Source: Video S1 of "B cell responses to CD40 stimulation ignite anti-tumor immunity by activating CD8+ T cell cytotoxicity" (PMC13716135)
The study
The authors treat mice bearing triple-negative mammary tumors with a CD40 agonist antibody or an isotype control antibody, and study B cells and CD8+ T cells in the tumors, draining lymph nodes and ex vivo co-cultures.

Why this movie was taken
It belongs to a live-imaging tumor cell killing assay. Mouse splenic CD8+ T cells, stimulated with anti-CD3, were cultured for 48 h with B cells from tumor-draining lymph nodes of isotype- or CD40 agonist-treated mice, re-isolated, stained with CFSE (green) and added to adherent, unlabeled KPB25Luv mouse mammary tumor cells (grey, transmitted light). The authors scored rounded tumor cells as dead and elongated ones as live. Videos S1 and S2 are cited together; neither the caption nor the frames say which B cell condition this one shows. Single panel, spinning disk confocal, 60X objective. Printed clock 00:00 to 12:40, read as hours:minutes (the text gives a 13 h series); 20 frames, so about 40 min apart. Scale bar 10 µm (printed "10 uM").

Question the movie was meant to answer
What do the CD8+ T cells and tumor cells do when kept together, and do the tumor cells change in shape or survival?

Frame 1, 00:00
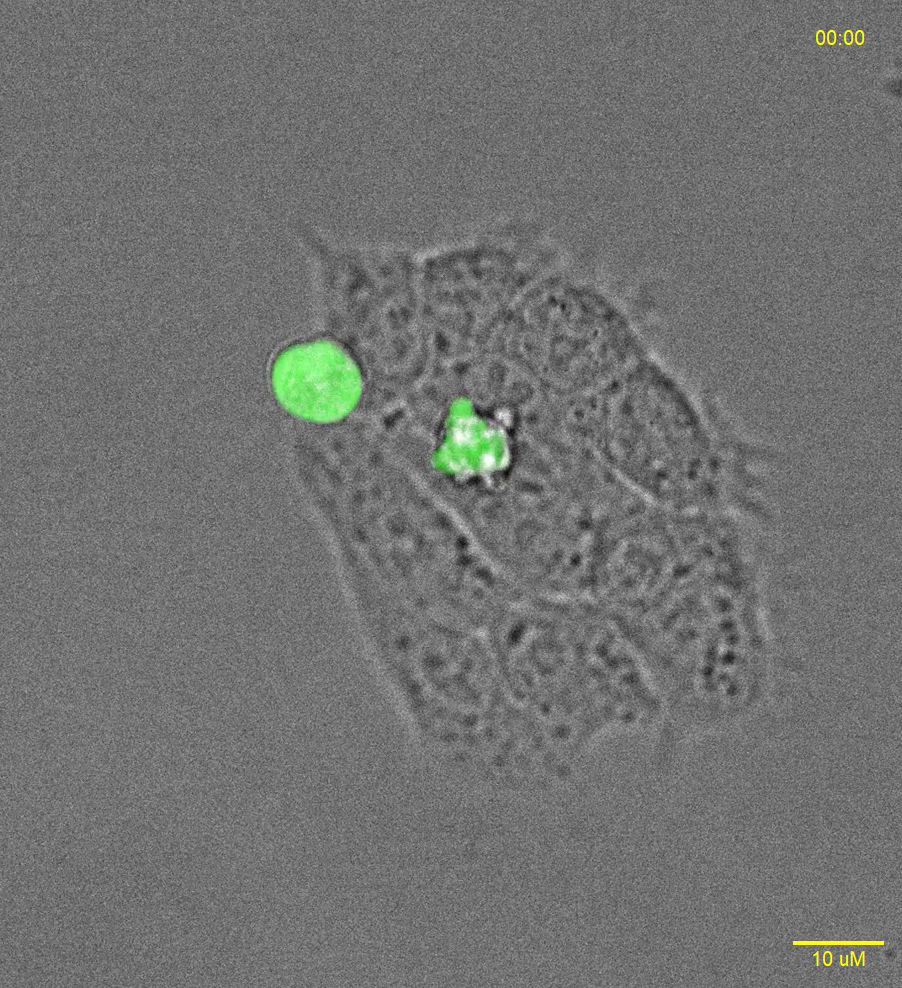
The system pairs cytotoxic lymphocytes with their potential targets: an island of perhaps eight to ten adherent KPB25Luv mammary tumor cells and two CFSE-labeled objects from the CD8+ T cell preparation. CFSE binds proteins throughout the cytoplasm and nucleus, so it marks T cell origin, not activation or killing. A CD8+ T cell normally kills by forming a synapse on its target and releasing perforin and granzymes, or through Fas ligand and cytokines such as IFN-γ. These splenic T cells were activated through CD3, so few are likely to be specific for tumor antigen, and how well they engage this target is open. The experiment asks whether prior culture with B cells alters that capacity, read out as tumor cells rounding up.

At the start the tumor cells are healthy by that criterion: flat, closely apposed along visible borders, and anchored at the island's edge by fine protrusions or retraction fibers. One T cell, round, evenly labeled and nearly 10 µm across, as expected of an activated blast, touches the island's margin without visibly flattening against it. The second, over the island's interior, is shrunken, lobed and refractile, so it is probably dying or already dead, though a still image cannot exclude a contorted, crawling cell.

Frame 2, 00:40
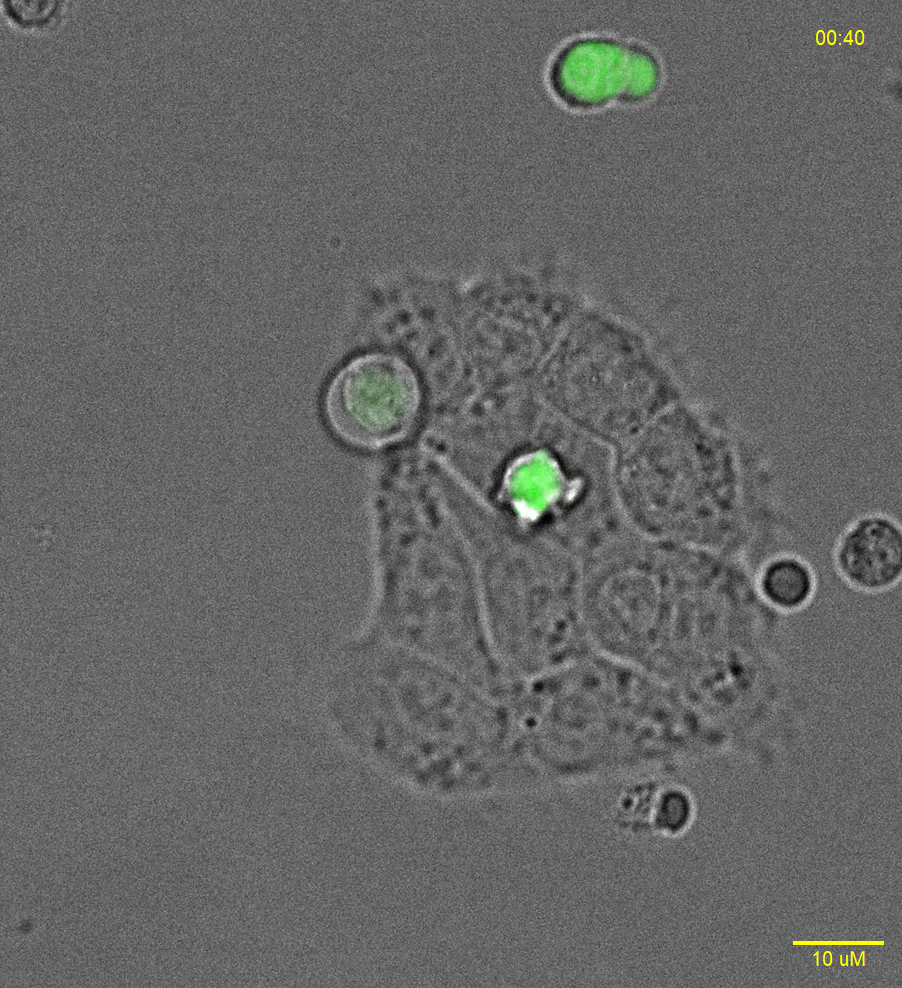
The clearest loss so far is among the effectors. The T cell at the island's margin has probably died by membrane rupture: it is still about 10 µm across, but most of its CFSE is gone and the weak remainder sits in a round inner compartment, probably the nucleus, surrounded by a pale, emptied rim. Bleaching or focus alone fits poorly, because the other labeled cells stay bright, though replacement by another cell within 40 min cannot be excluded. The shrunken T cell has compacted but keeps its dye and its place on the island, which favors an apoptotic body over a crawling cell.

The tumor cells remain flat and joined, and they are still remodeling: the margin below the dying T cell has become concave, while a neighboring cell has spread a thin lamella outward. None has rounded up. A labeled doublet, either two T cells or one dividing or blebbing, has arrived off the island, along with small unlabeled round bodies, possibly carried-over lymphocytes or debris.

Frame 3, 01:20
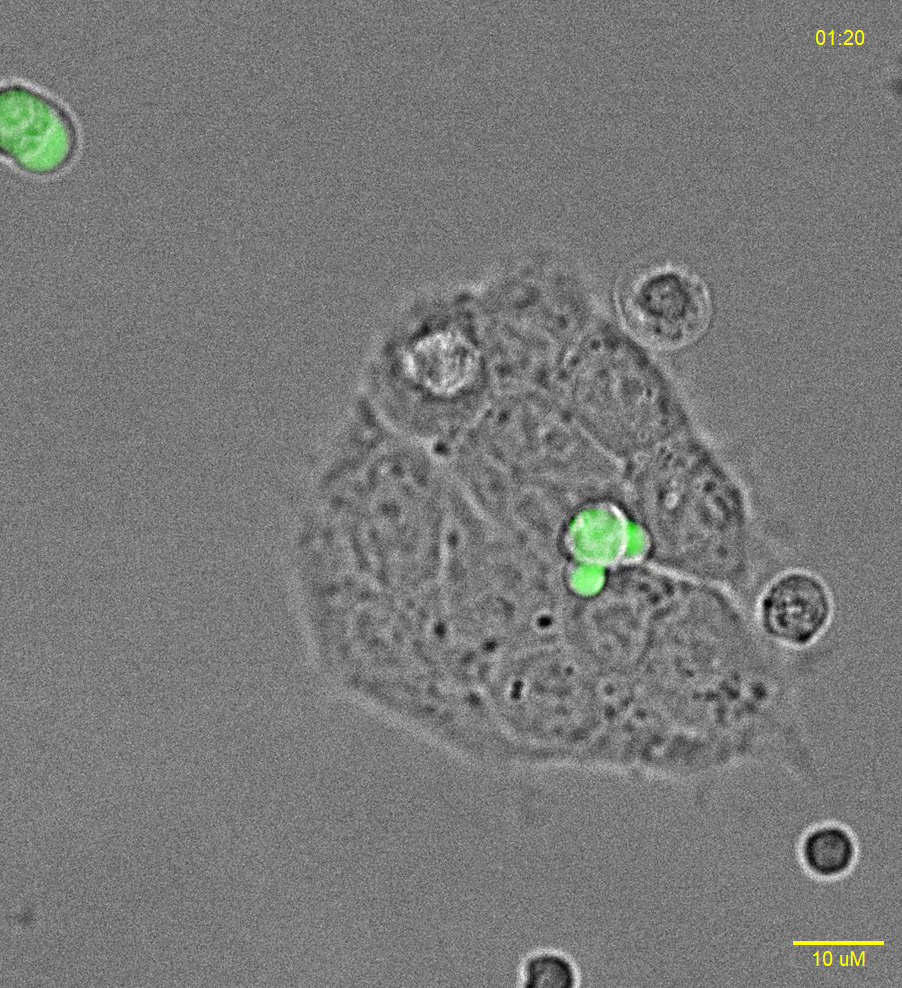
The tumor cells are still behaving like live epithelium. Along the margin that had turned concave, they have spread outward by about 7 µm and filled the notch, so the island again has a smooth, convex edge, and nearly all its cells remain flat and joined. The place to watch is the cell at the island's upper corner, where a rough, refractile body about 7 µm across, without visible CFSE, lies above a curved border. The dim T cell has left its place at the margin only about 8 µm away, so the body is probably that cell or its remnant, now resting on the epithelium, though early condensation of the corner tumor cell is not excluded.

A ghost with a dark inner body and pale rim, also without visible CFSE, now touches the opposite side; it may be another dead lymphocyte or, less simply, the dim T cell drifted across. Over the island, a labeled body about 7 µm across carries two smaller, brighter spheres, probably an apoptotic T cell shedding blebs. It carries more label than the compact remnant before it, so a new cell may have replaced that remnant. The former doublet is a poor candidate, because a labeled body of similar size and two-lobed shape now lies far off the island at the field's edge.

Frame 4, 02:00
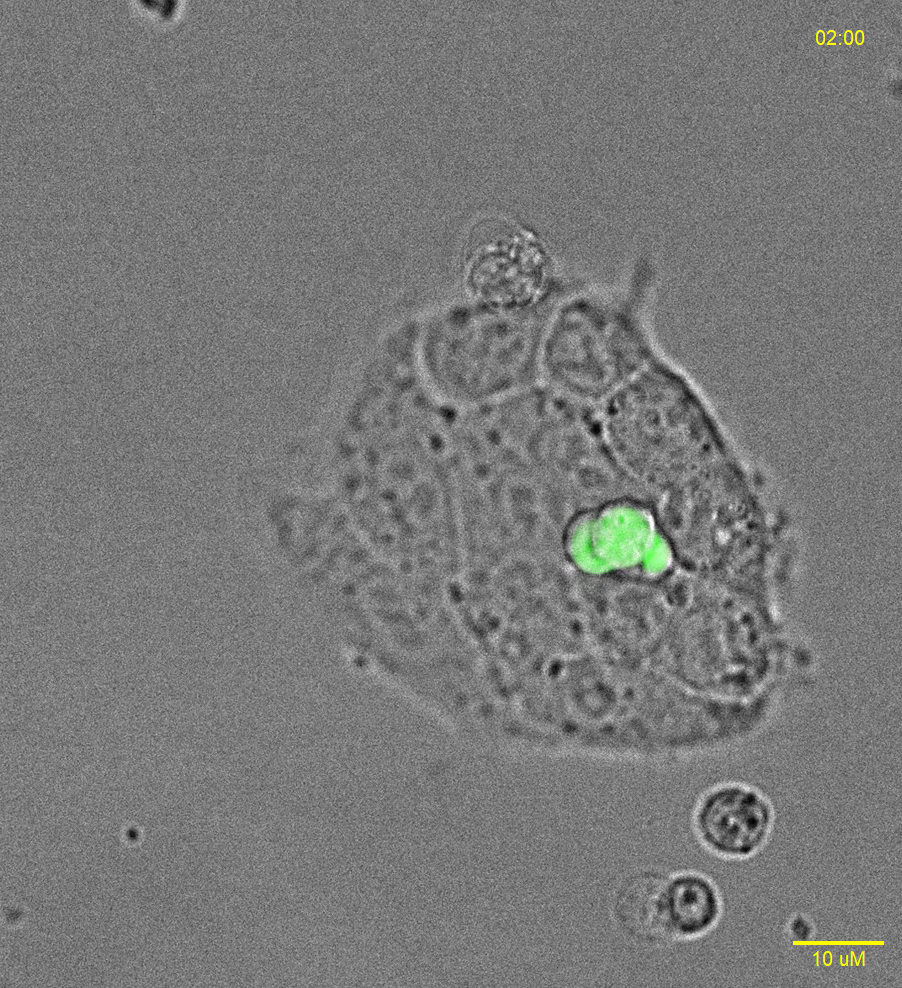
The tumor cells are still alive by the assay's criterion, but the island is reshaping. Its upper margin has pulled in by roughly 4 µm and left a short, fiber-like projection, while a thin, ruffled lamella extends from the opposite flank. The cells along the upper and outer edge now have sharper, curved borders, so they may be thickening as actomyosin contracts, though a small focus shift could also sharpen borders. None has detached or rounded up.

The upper-corner cell is intact now that the refractile body no longer covers it, which makes condensation of that cell unlikely. A granular body with a pale bleb sits just outside and may be the same debris.

The labeled cluster has stayed in place, and its lobes have rearranged and now fill a shared, angular outline about 12 µm across. It keeps its CFSE, consistent with apoptotic fragments retaining their membranes. Tumor cells may be enclosing it, but this view cannot separate engulfment from fragments lying on top.

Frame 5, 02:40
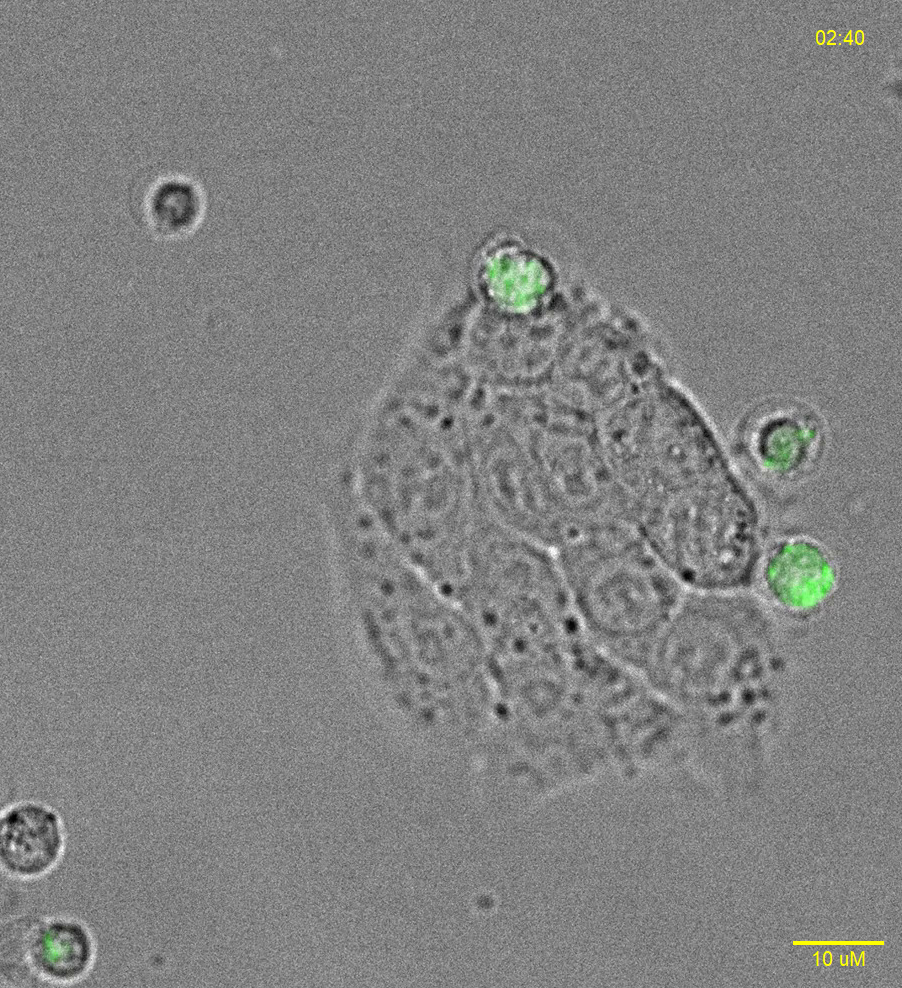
The labeled cells have changed places, and the tumor cells have survived the contact. The CFSE-bright cluster has left the island and the epithelium beneath it is intact, with nuclei and borders visible, so it was probably lying on top rather than being engulfed, as I suggested earlier.

Three labeled bodies now sit at or near the margin. Two are round, about 7 µm across and patchily labeled. The one at the top lies where the unlabeled granular body was and has a similar pale bleb. It may be a T cell that replaced dead material, which cannot regain CFSE, or the same cell with its dye now in the confocal plane, in which case that body was not debris. The third is shrunken and dim inside a pale rim, probably dying. None visibly flattens against a target, so contact need not mean a lytic synapse.

The tumor cells have pulled in the flank lamella but spread about 3-5 µm along the lower edge, so they are still redistributing adhesion and actin. The cell along the flank nearest the T cells has a sharper, darker border, perhaps from thickening or tension, but it stays attached and elongated. None has rounded up.

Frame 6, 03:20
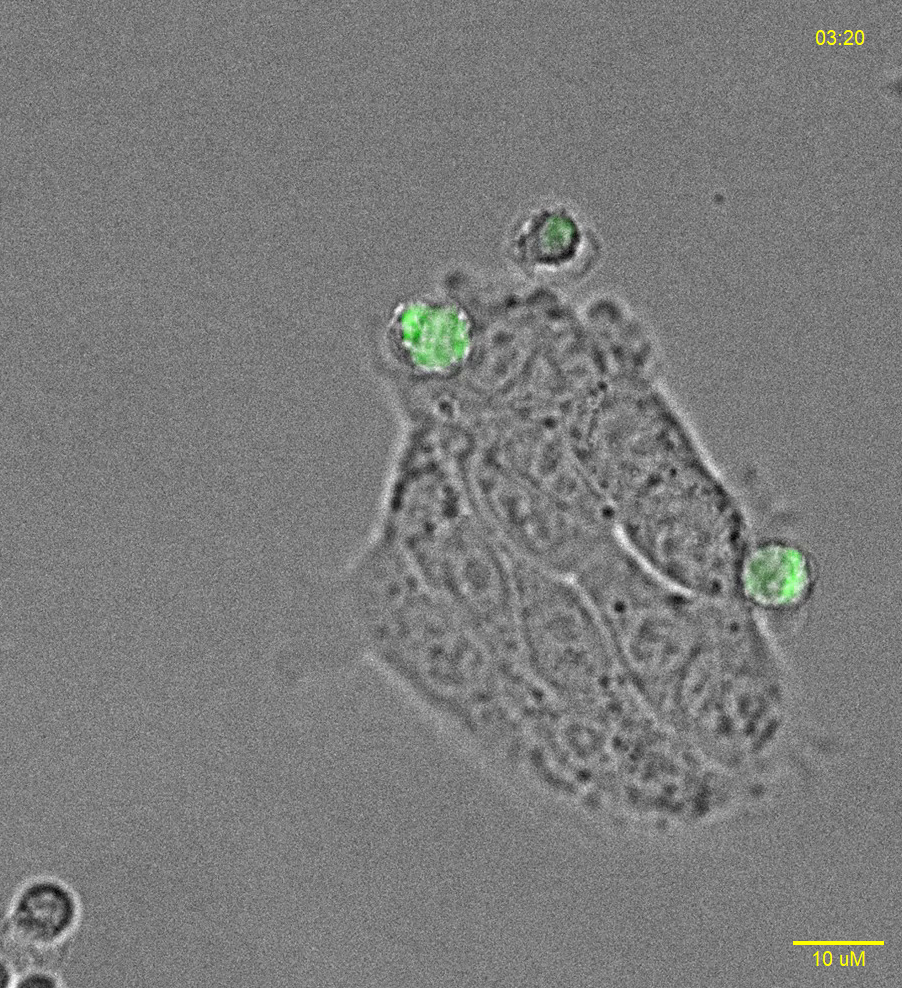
Two labeled T cells have kept their CFSE and stayed close to the island. One now abuts the outer corner of the sharp-bordered flank cell, having closed a gap of 2-3 µm; the other, if it is the same cell, has moved about 11 µm along the upper margin. Both are still round and do not flatten, so neither shows a synapse-like shape, though a brief or narrow contact could be missed. The dim cell with a pale rim now near the top may be the dying one from the flank, drifted about 35 µm, or another dying cell.

The tumor cells are contracting on one side and spreading on the other. The side opposite the flank cell has pulled in by several micrometers into a taut, concave edge ending at a pointed tip, as actomyosin tension between adhesions would produce, while the lower edge has advanced about 5 µm. A bright crescent marks the flank cell's inner border, probably a step in cell height or a strained junction. That cell remains attached and elongated; none has rounded up.

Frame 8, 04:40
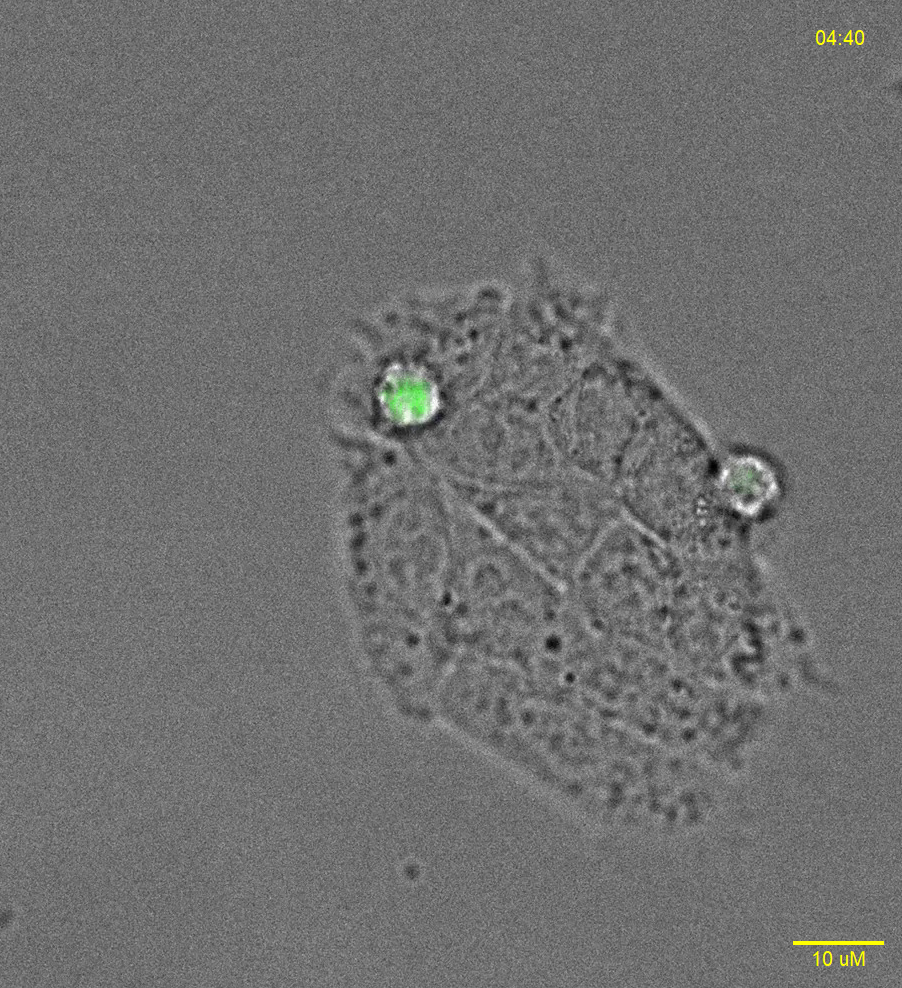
The tumor cells have spread, so the tension seen earlier was reversible. The taut, concave side has relaxed and advanced about 4-7 µm, and the upper T cell, still round, now lies over the epithelium, partly because the tumor margin spread past it. The lower edge pulled in by about 10 µm and then respread, a cycle of adhesion release and actin-driven protrusion that takes living cells. The bright crescent has faded while other borders have sharpened, which fits shifting junctional strain or cell height. None has rounded up.

The flank T cell is still round and in contact, but after 04:00 it lost most of its visible CFSE and gained a thick refractile rim. The upper T cell made the same change, more mildly, at 04:00 once epithelium lay beneath it, and has since regained about half of the lost signal. The flank cell has therefore probably been lifted out of the confocal plane as it mounts the tumor edge; death is possible but not needed to explain the dimming. It moved about 10 µm along the margin as the neighboring tumor cells shifted the same way, so they may be carrying it. Refractile granules in the tumor cell beside it could be vesicles or debris, and do not establish injury.

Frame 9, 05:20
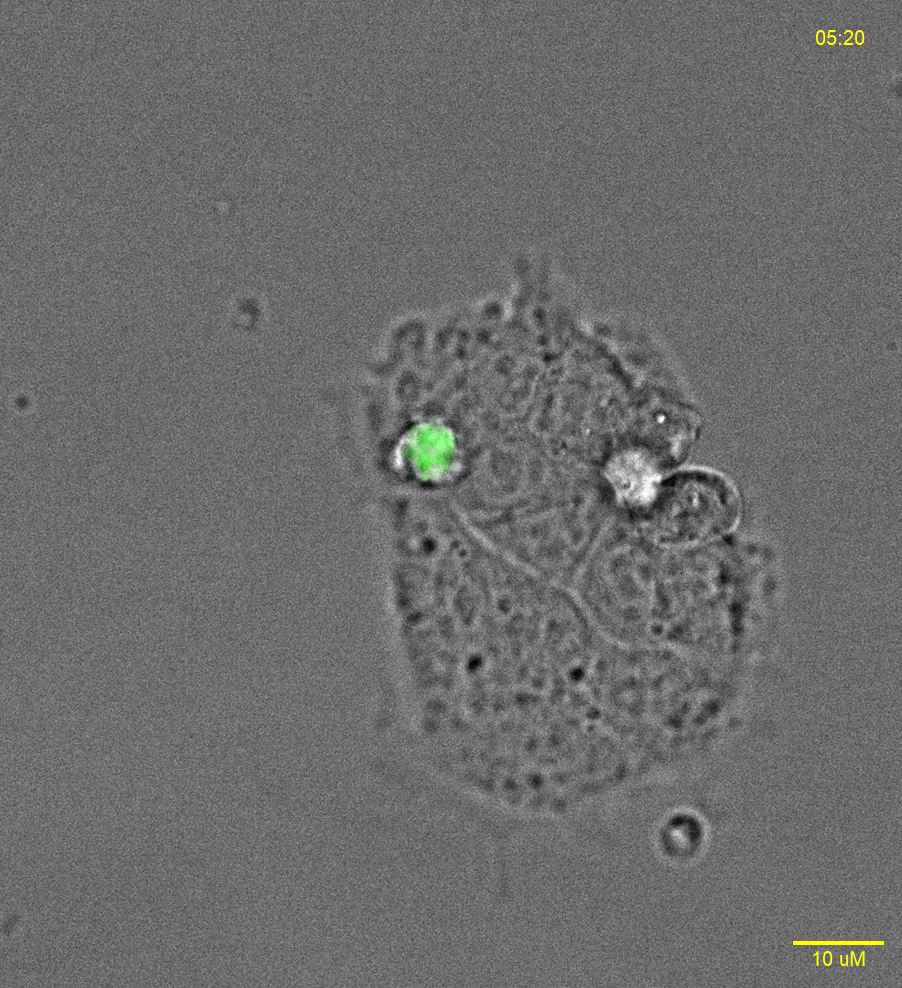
The tumor cells around the flank T cell are bulging, and the T cell itself has probably climbed onto the sheet. Where the flank cell's flat, granule-bearing edge lay, there is now a dense, refractile body about 6 µm across, flanked by a smooth-bordered 9 µm balloon and a granular 7 µm swelling. The body has the size of the flank T cell, which has left its spot about 12 µm away and had been fading while its rim grew more refractile, so the body is most simply that cell, now too high for its CFSE to be detected. Its ruptured remnant would look similar.

The granular swelling is continuous with flat tumor cytoplasm, so it and the balloon are probably tumor cell blebs, where internal pressure pushes out the membrane as the cortex contracts or detaches. Such blebs can be reversible or the start of apoptosis, and a condensing tumor cell remains a possible reading of the whole cluster. Prior T cell contact makes lytic injury plausible but does not prove it.

The disturbance is local: neighboring tumor cells keep their junctions and flat shape. The opposite margin has pulled in by about 5 µm, and the CFSE-bright T cell has shifted a similar distance, probably carried along.

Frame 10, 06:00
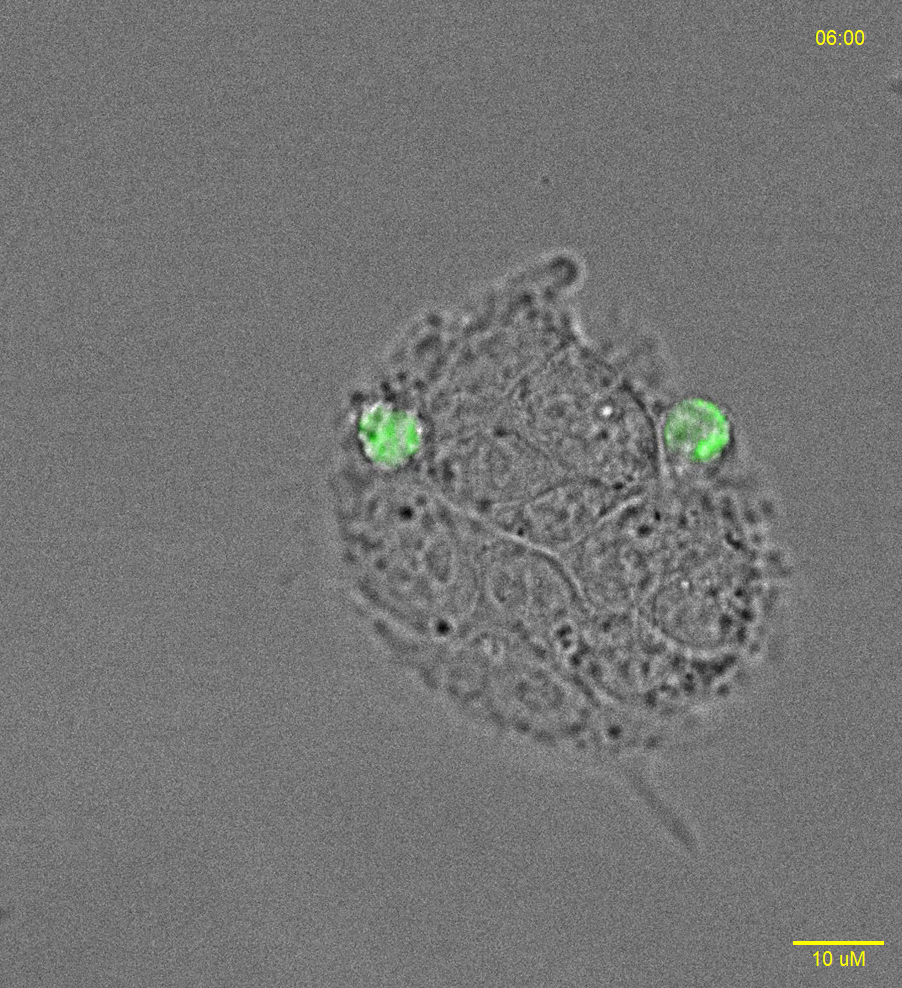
The tumor cells beside the flank T cell have recovered a flat shape, so the disturbance at 05:20 was probably transient bulging rather than death. The refractile body and its balloon have gone, a continuous curved border runs through the site, and a bright granule like the one in the granular swelling now lies inside a flat cell. In the companion movie, Video S2, tumor cells that round and blister stay that way for hours, unlike these. Solid tumor cells can also repair sublethal T cell hits, with nuclear envelope damage recovering in a median of about 49 min in melanoma cells [PMC8410835], but nothing here reports such a hit. A cell lost and replaced by its neighbors within 40 min cannot be fully excluded.

A round, CFSE-bright T cell about 7 µm across now sits by that border, about 9 µm from where the refractile body was. It is most simply the flank T cell back in the confocal plane, so that cell had not died, though a new arrival is possible. Its dye is concentrated on the side away from the border, but CFSE does not report lytic granules, so this says nothing about synapse polarity.

The tumor cells keep remodeling: the lower edge has retracted about 7-10 µm, leaving a retraction fiber about 12 µm long, while the side under the other T cell has spread several micrometers outward.

